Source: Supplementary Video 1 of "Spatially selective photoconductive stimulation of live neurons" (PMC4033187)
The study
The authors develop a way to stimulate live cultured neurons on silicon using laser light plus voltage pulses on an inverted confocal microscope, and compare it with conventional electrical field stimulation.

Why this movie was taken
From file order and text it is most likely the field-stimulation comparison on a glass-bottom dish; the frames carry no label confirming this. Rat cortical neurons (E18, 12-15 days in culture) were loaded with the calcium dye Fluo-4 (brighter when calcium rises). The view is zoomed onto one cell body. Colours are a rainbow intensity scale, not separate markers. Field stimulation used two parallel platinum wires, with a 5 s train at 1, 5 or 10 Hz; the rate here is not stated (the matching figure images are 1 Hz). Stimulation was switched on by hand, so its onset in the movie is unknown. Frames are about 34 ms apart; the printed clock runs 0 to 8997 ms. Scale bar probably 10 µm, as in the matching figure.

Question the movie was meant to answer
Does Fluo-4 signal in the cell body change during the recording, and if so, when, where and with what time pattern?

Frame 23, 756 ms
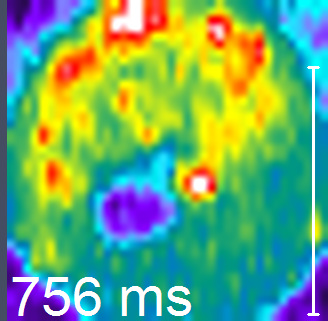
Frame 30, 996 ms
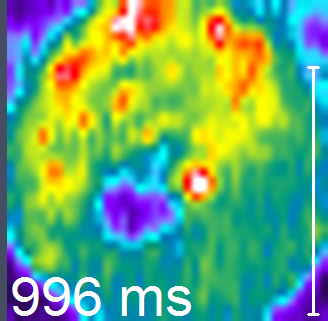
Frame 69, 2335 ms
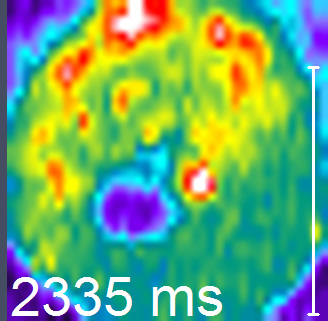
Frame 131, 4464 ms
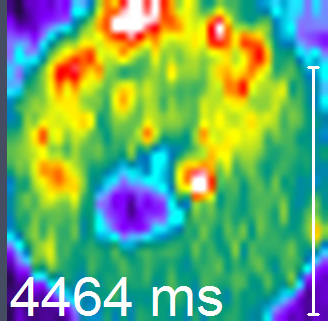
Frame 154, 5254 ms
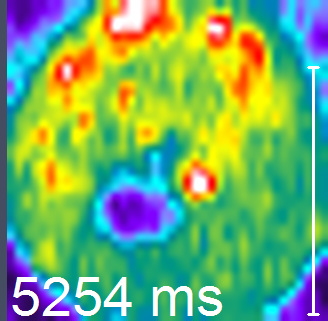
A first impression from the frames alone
Calcium signal builds up in the dim half at only 1 Hz and has not recovered 3.4 s after the last rise. The notes record six rises. The brighter cytoplasm nearly resets between them, while the dim half climbs in steps, peaks near 5.7 s and ends above its starting level. The sheets agree: much low-signal area before 0.5 s, less at the sixth rise, only partly restored at 8997 ms. Brief entry plus slow local clearance would do this. If this region contains the nucleus, sparse firing would leave a standing nuclear calcium load. Slow focus drift, the nonlinear display scale and different dye behaviour in the two regions are live alternatives.

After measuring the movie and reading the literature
Calcium signal lingers in the cell's dim half
In one neuron pulsed once a second, the calcium-dye signal in the dim, smooth half of the cell body (possibly the nucleus, which was not stained) falls back less between pulses than in the bright half, so it climbs in steps and is still about half raised 3 s after the last pulse.

What cannot be tested comes first: there is no nuclear stain, reference dye or unstimulated control, so what the dim half is, and why it lags, stay inferred. What can be measured supports the first reader's observation in one cell and one six-pulse train.

The pulses are about 1.01 s apart, and Figure 4D labels this same cell 1 Hz. In relative intensity, dim-half troughs climb from 8.6 to 20.1 units above baseline while bright-half troughs stay at 3.2-4.7. The dim half loses about half of each step within a second, other regions about four fifths. At the end it keeps 0.48-0.70 of its sixth peak, depending on colour-scale calibration; the bright half keeps 0.19-0.20. The bright half therefore resets only partly, but hardly builds up.

The rainbow scale is the obvious artefact. Four calibrations preserve the contrast, and rim pixels of matched brightness fall back between pulses like the bright half (0.46 and 0.50 against 0.75). One result weakens the control: at the end the left rim keeps 0.06 and the right rim 0.36, so the size of the final difference is less secure than the difference between pulses. Lateral drift is tiny, and texture and hole contrast give no sign of focus change, though small axial drift remains possible.

The tail is not simply slow decay. With a free baseline, both regions settle on a plateau within the window, 0.42-0.64 of the sixth peak in the dim half and 0.21 in the bright half.

Across the other movies, regional build-up appears in 2 of 3 (Movie2, Movie3; not Movie4), but a clear regional difference at the end appears in 0 of 3. Those cells were photostimulated on silicon.

My reading, about 60%, is that the dim half contains the nucleus, filling from the cytosol and emptying more slowly. Its later peak fits: 103-206 ms against 69 ms here. Dye behaviour, out-of-focus signal or a poorly cleared cytoplasmic zone remain live.

The paper plots build-up only as whole-frame averages (Figure 4A). The nearest paper I opened reports a nuclear lag of about 0.2 s in field-stimulated hippocampal neurons; slower nuclear decline is reported in cardiomyocytes, and one uncaging study saw no decay difference. This is a real but modest new case of a known kind. A nuclear stain, a reference dye and a 20 s tail would decide it.

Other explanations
1. Different dye behaviour or buffering in the two regions, including dye in organelles of the bright, grainy cytoplasm: about 20% as the main cause. For: the bright half is grainy with saturated spots, and AM dye can enter organelles (established knowledge). Against: a constant added signal cannot change fractional recovery, and both rims fall back between pulses like the bright half. Not testable without a reference dye.
2. A nucleus-free cytoplasmic zone, or out-of-focus light from another slower part of the cell: about 13%. For: same kinetics expected; Movie2's slow lobe could even be a second cell (inference). Against: smooth texture, size and a sharp border.
3. Slow focus drift: about 5% as the main cause; may add to the end plateau. For: the plateau, and the left/right rim difference at the end, which a sub-pixel lateral shift could also give. Against: pulse-locked steps; texture and hole contrast show no trend.
4. Nonlinear colour scale: about 2%. It changes the size of the first dim step and of the end residual (0.48-0.70), not the regional contrast.
Bleaching would lower the end level, the wrong sign (established knowledge).

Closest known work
Nearest opened: PMC9795003, cultured rat hippocampal neurons, field stimulation, Fura-2; the nuclear signal lags the central cytoplasm by about 0.2 s. Same: field-evoked nuclear lag. Differs: 9 Hz; the passages read do not give recovery at 1 Hz.
PMC4405540 (opened): Fluo-4 in paced cardiomyocytes; nuclear rise and decline slower, attributed to diffusion through pores. Same proposed mechanism, different cell.
PMC3403568 (opened): abstract; non-infolded hippocampal nuclei integrate calcium signals. No matching trace.
PMC1950097 (opened): uncaging; nuclear and cytoplasmic decay indistinguishable. Partial counter-example.
PMC6373492 not opened (seen). PMC6666017 and PMC3127091 were tried but are not in the open collection, so earlier reports may well exist.
Left as new: only the 1 Hz, region-resolved build-up in one cortical neuron, with identity unproven.

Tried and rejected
Equal-length colour scale as the main scale (inflates the first dim step). Automatic knot calibration (failed at one knot). Six-pulse single-exponential model forced back to F0: tau 3.9 vs 0.68 s; rejected because a free baseline gives 1.19 vs 0.58 s plus a plateau. Inward delay gradient inside the dim half: too noisy. Pooled rim as a control for the end level: weakened, because left and right rims differ. Bright plateau as 'almost none': wrong, it is 0.21 of the sixth peak. Saturated spots and the text overlay were not used for conclusions.

